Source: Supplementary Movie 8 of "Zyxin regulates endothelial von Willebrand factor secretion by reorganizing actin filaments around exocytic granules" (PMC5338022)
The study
The authors ask how human endothelial cells release von Willebrand factor (VWF) from their storage granules, Weibel-Palade bodies (WPBs), and whether zyxin, a focal adhesion protein linked to actin, has any part in it. They image live cells close to the plasma membrane with high-NA TIRF-SIM (about 84 nm resolution).

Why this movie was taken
To view zyxin and a single WPB together during one release event. The cell is a human umbilical vein endothelial cell (HUVEC) co-expressing Halo-zyxin (labelled with JF549 dye, magenta) and GFP-VWF (green, the WPB cargo). According to the text, cells were stimulated with forskolin, which raises cAMP; imaging began 5 min after stimulation. Three panels, left to right: zyxin alone (grey), VWF alone (grey), merge (zyxin magenta, VWF green). 22 frames, 3 s apart; the printed clock (min:s) runs from 00:00 to 01:03. Scale bar 0.5 µm. Actin and the plasma membrane are not labelled.

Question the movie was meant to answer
How are the zyxin and VWF signals distributed relative to each other, and does either change in position, shape or brightness over time?

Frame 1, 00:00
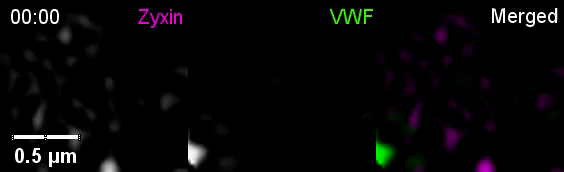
The endothelial cell keeps VWF, the large adhesive protein that catches platelets at wounds, coiled as tubules inside Weibel-Palade bodies. After a stimulus such as forskolin, which raises cAMP, these organelles dock at the plasma membrane, fuse, and let VWF out. The cargo is bulky and does not simply diffuse away, and other work on WPBs and large secretory granules shows that actin and myosin II can assemble around the fused organelle and help squeeze it empty. Zyxin binds α-actinin and VASP and so could help build or reinforce such an actin structure; the movie asks whether it gathers at a releasing WPB.

Five minutes into stimulation, zyxin sits in small, dim puncta and short streaks scattered along the cell's basal cortex, with a brighter patch at the edge of the field. These are much smaller than mature focal adhesions and probably mark minor adhesions or actin-associated clusters. VWF is concentrated in one compact body at the field's margin, with almost none in the middle, and zyxin forms no ring or cap on the visible part of that body. Nothing here shows fusion. A WPB that later appears centrally may now lie too deep for TIRF to excite.

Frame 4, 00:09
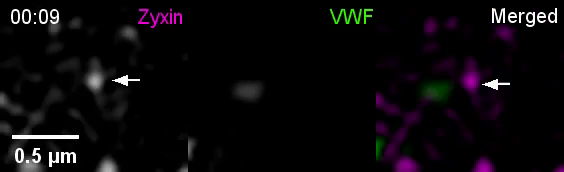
A Weibel-Palade body has entered the TIRF layer, and zyxin is gathering beside it. VWF emerges centrally at 00:03 and is stronger by 00:06, consistent with the organelle moving toward the membrane. Fusion could also brighten GFP by neutralising the acidic lumen, but this modest rise does not distinguish the two.

Zyxin clusters in a looped patch against the VWF at 00:03, bends into a partial cap along one side at 00:06, then condenses by 00:09 into one bright spot about a quarter of a micrometre from the VWF centre. The VWF meanwhile shifts away from it by a similar distance, while the zyxin patch at the field's edge stays put, so this is not simple stage drift. Such rapid remodelling suggests exchange on a local actin scaffold rather than a mature adhesion. The zyxin does not enclose the VWF, and no cargo loss from this body is evident, so recruitment before fusion remains only a possibility.

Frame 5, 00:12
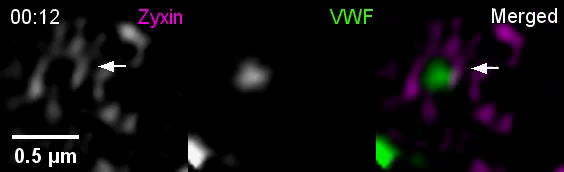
Zyxin now partly frames the Weibel-Palade body, making a better case for a scaffold assembling around the organelle. Within 3 s the compact zyxin spot gives way to an open arch, with strands on both flanks and over one end of the VWF, a gap on the remaining side, and a zyxin-poor centre that the VWF fills. The signals overlap only along one flank, as expected if zyxin sits on actin outside the organelle rather than with the cargo.

The VWF becomes about fourfold brighter and changes from a flattened patch to a rounder body about a quarter of a micrometre across. In other studies WPBs collapse to spheroids at fusion, but they also swell, to a radius of roughly half a micrometre (PMC4169479), and this body stays much smaller. The VWF body at the field's margin brightens at least as strongly in the same 3 s, so both organelles have more likely come deeper into the TIRF field, through a shared change in height or focus. Early fusion is not excluded, but no cargo has visibly left and any squeezing by actomyosin remains inference.

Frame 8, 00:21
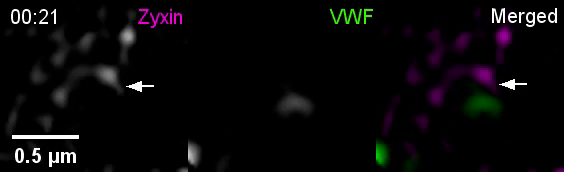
The Weibel-Palade body travels nearly 0.4 µm along the cortex, away from the bulk of the zyxin, and its VWF signal falls to about a third. The round VWF body flattens by 00:15, with a faint tail toward the zyxin, dims mostly by 00:18, and by 00:21 is a shallow crescent. Zyxin gathers into a hooked patch on the trailing side, condenses at 00:18, then opens into an arc with one bright knob, its hollow facing the VWF.

A push from behind would fit this arrangement, but at 00:18 weaker zyxin puncta also lie just ahead of the VWF and along one flank, so zyxin is not confined to the trailing side until 00:21. It behaves like a frame whose parts keep turning over, probably by exchange on rapidly remodelling actin, which is unlabelled. The marginal VWF body fades in the same steps, so retreat of both organelles from the TIRF layer explains the dimming at least as well as cargo release. Nothing here shows fusion.

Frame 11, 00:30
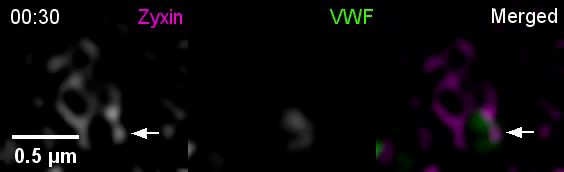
Zyxin shifts from capping one end of the Weibel-Palade body to lying along its flank, while the VWF itself is being deformed. By 00:24 the zyxin arc has condensed into a bright wedge touching the VWF, and the cargo stretches away from that contact, forming a hook about 0.4 µm long at 00:27. The VWF signal also recovers by more than half over these 6 s, so the earlier dimming was at least partly reversible and was not simply cargo loss. The polarity fits force applied from the zyxin side, or a rod-like organelle tilting into the TIRF layer, but neither force nor the membrane is visible.

The largest zyxin change comes in the last 3 s. Its bright spot disperses into a beaded strand overlapping the VWF, plus a separate branched network with a closed loop. That loop holds no detectable VWF, so it is not a ring around visible cargo and may be part of the cortical actin mesh. The VWF shortens and dims into a small C, but the marginal body fades at the same moment, so a change in height or focus is the simpler reading than release.

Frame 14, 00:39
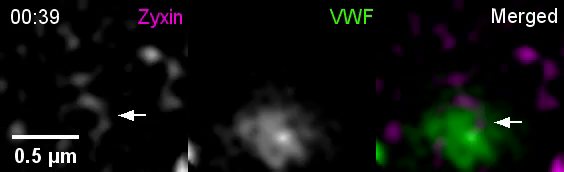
The Weibel-Palade body has now almost certainly fused and is expelling VWF. At 00:33 the VWF is still a compact C, and by 00:36 a brighter, tapered body about 0.4 µm long, though the marginal body brightens as well. Within the next 3 s the VWF signal jumps about sixfold and becomes a cloud roughly 0.8 µm across, around one intense spot. Neutralisation of the acidic lumen probably unquenches GFP while cargo spreads beneath the cell; the spot may be VWF still at the exit site. The marginal VWF body dims slightly, breaking the parallel between the two organelles and arguing against a focus change. The pore itself is not reported, so it could have opened anywhere between two frames or a little earlier.

The cloud is over four times brighter than the organelle ever was before, so little cargo can have left earlier; the previous dimming and bending more likely reflect movement before fusion.

Zyxin puncta flank both ends and the convex side of the VWF at 00:33, then zyxin gathers into a bright bar beside it at 00:36. At 00:39 only a dimmer, open arc overlaps one side of the cloud. Zyxin was therefore in place before release, and the arc may be what remains of that structure or the start of a new one; squeezing remains unshown.

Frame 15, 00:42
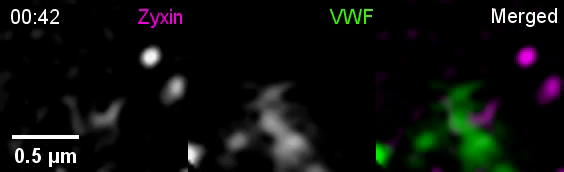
The released VWF is reorganising from a cloud into a coarse, clumped strand, which fits a long multimer uncoiling and staying tangled beneath the cell rather than diffusing away like a small soluble cargo. The intense central spot is lost and the haze thins, while VWF extends as a forked end, a narrower waist, a thick lobe and a separate clump, over more than 0.6 µm and out of view. The spot may have been the last compact cargo unpacking, although the motion of such material can distort SIM detail.

Zyxin has replaced its arc with a brighter hooked wedge on one side of the VWF waist and a fainter strand on the other. The two could be parts of an incomplete actin scaffold around the fused organelle or its exit, but no closed ring is visible and the waist does not prove squeezing. Two zyxin puncta away from the VWF also condense and brighten, so not all zyxin remodelling here can be attributed to this release.

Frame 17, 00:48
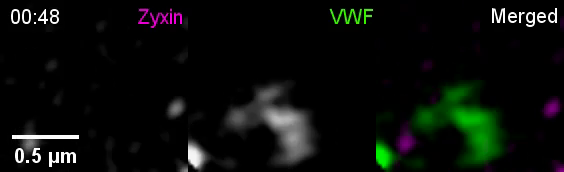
Zyxin leaves the release site while much of the VWF stays, so whatever zyxin was doing there was brief. Its hooked wedge shrinks to a compact patch overlapping the VWF flank at 00:45 and is gone by 00:48; the opposite strand is already lost at 00:45. A local actin scaffold may have been dismantled, or zyxin alone may have come off it. Bright VWF argues against simple defocus, and a new zyxin patch beside the far end of the VWF argues against bleaching alone. One distant zyxin punctum also vanishes, so turnover is not confined to this site.

The VWF joins its separate clump and curls into a thick arch about 0.65 µm across around a VWF-poor hollow. It is probably a tangled multimer relaxing in the narrow space beneath the cell. The waist at 00:42 fills in before zyxin is gone, which weakens my suggestion that flanking zyxin marked a constriction.

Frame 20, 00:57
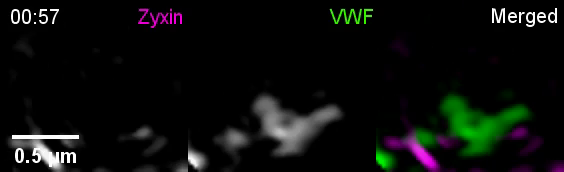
The released VWF stays in place and keeps refolding, behaving like a flexible, tangled multimer held beneath the cell rather than soluble cargo washing out. The arch kinks into a Z around a dense bar at 00:51, bunches into a block about 0.6 µm long at 00:54, then opens by 00:57 into a branched strand with one arm reaching outward. The smaller clump separates again at 00:51, so its junction with the main mass at 00:48 was transient or thin, and it trails a curled thread at 00:54.

Zyxin does not re-form a cap around the main VWF. Instead it builds up sharply beside the small clump, partly overlapping it, as a compact spot at 00:54 that becomes a streak by 00:57, with small patches now near the main strand. This may be renewed actin assembly or a nascent adhesion. Short zyxin rods far from VWF also come and go within seconds, so the proximity may be coincidental.

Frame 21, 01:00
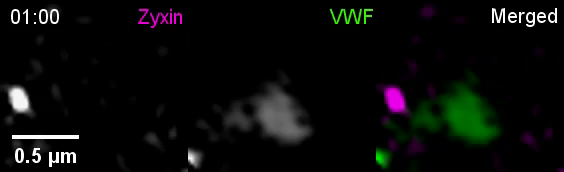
The released VWF loses its extended shape and draws into a dimmer, softer-edged mass about 0.45 µm across. The outward arm is gone, and the separate small clump is replaced by a faint, patchy extension with small gaps. A flexible multimer tangle recoiling, or tilting away from the membrane, could do this. Some VWF may also be leaving or thinning below detection, but the marginal VWF body shrinks too, so focus or bleaching could account for part of the dimming.

Zyxin's streak beside the small clump disappears, and a compact, intense spot about 0.2 µm long appears roughly 0.4 µm away, clear of the main VWF by more than a quarter of a micrometre. It could be the same cluster moved, but loss at one site and assembly at another is as likely at 3 s sampling. Having not stayed with the clump, the 00:57 streak now looks more like general cortical or adhesion turnover than a scaffold serving this release. Zyxin does not surround the remaining VWF.

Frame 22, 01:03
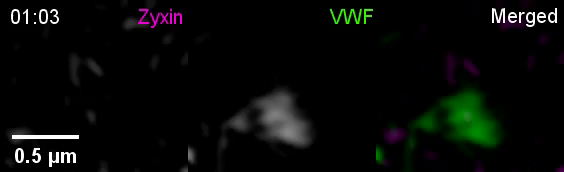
The released VWF is still held beneath the cell at the end of the movie. Its tangle tightens into a crisper triangular mass that tapers into a thin thread, which bends away for about 0.3 µm. A partly unravelled multimer strand trailing from a denser knot would look like this. The mass is brighter at its peak but more compact, so its total signal has not recovered and stays nearly 40% below that at 00:57. Some VWF may have left, or lifted out of the TIRF layer; in other HUVEC recordings VWF disperses from release sites with a half-time of nearly 6 min (PMC3214045), so a change in height or tilt seems likelier than so sudden a loss.

The intense zyxin spot is gone within 3 s. A faint patch lies about a quarter of a micrometre from its former place, and two dim rods sit just off the VWF, with one weak punctum overlapping it. So brief a cluster does not behave like a maturing adhesion, and probably reflects cortical actin turnover.

Overall, zyxin was concentrated beside the WPB before release, then fell below the level of its surroundings while VWF remained. That fits a transient role at the organelle, but one event without labelled actin cannot show squeezing or cause.

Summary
Endothelial cells store coiled VWF in Weibel-Palade bodies (WPBs) and release it when these fuse with the plasma membrane. In other studies, actin and myosin II can help expel this bulky cargo after fusion, and after cAMP stimuli myosin IIa also helps build an actin framework around the WPB that aids exocytosis (PMC8794916). Zyxin could help build or reinforce such actin.

Here a WPB enters the TIRF layer at 00:03, with zyxin already beside it. Until 00:36 zyxin shifts between a spot, partial frame, cap, flanking strand and scattered puncta, while the WPB moves, changes shape, and brightens and dims largely in step with a second VWF body, probably before fusion. Between 00:36 and 00:39 VWF alone brightens about sixfold and spreads into a cloud about 0.8 µm across, almost certainly reflecting fusion and release, with an open zyxin arc overlapping one side. Zyxin forms a hooked wedge at 00:42, shrinks at 00:45 and leaves that site by 00:48. VWF refolds like a tangled multimer with nearly constant signal until 00:57, then loses almost 40% of it by 01:00 without recovering. Zyxin clusters appearing near it at 00:54–01:00 are brief and do not re-form a cap.

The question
Zyxin and VWF lie next to each other with partial overlap, and both change in position, shape and brightness. Zyxin partly frames the WPB at 00:12, caps one side at 00:21, flanks its ends at 00:33, arcs over the released cloud at 00:39 and flanks it at 00:42, then has left that site by 00:48. VWF goes from a compact body (00:36) to a cloud (00:39), then a persistent tangle (00:42–01:03). I saw no closed zyxin ring around VWF.

The movie answers the descriptive question clearly for this one event. Zyxin within about a third of a micrometre of the WPB is roughly 1.4–4.7 times that in the rest of the field before the burst, and falls below its surroundings from 00:48. This supports early, transient local recruitment, although zyxin also turns over elsewhere and does not hug the VWF more than chance in every frame. It cannot show squeezing or whether zyxin is needed.

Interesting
Zyxin lies beside the WPB more than 30 s before the burst. It may mark an actin framework built before release; in companion movies of the same study, an actin ring surrounds a WPB at least 12 s before its VWF burst, and zyxin beads along such an actin ring. It might instead mark cortical actin that only holds the organelle, or chance proximity. Confidence is moderate. Many events could be aligned to a pH-sensitive fusion reporter and compared with randomised positions, with actin labelled.

The WPB moves nearly 0.4 µm away from most of the zyxin by 00:21, and stretches from a zyxin contact at 00:24–00:27. Actomyosin could be pushing it, but tilting could look similar, and zyxin puncta also lay ahead of it at 00:18; confidence is low. Three-dimensional imaging with zyxin depletion or myosin II inhibition would test this.

VWF keeps refolding for at least 24 s after release. I am fairly confident that it is retained, as expected from the half-time of nearly 6 min for VWF dispersal in other HUVEC recordings (PMC3214045), less so whether trapping beneath the cell, adhesion or an organelle remnant holds it. Flow, labelling of extracellular VWF, and multimerisation-defective VWF could separate these.

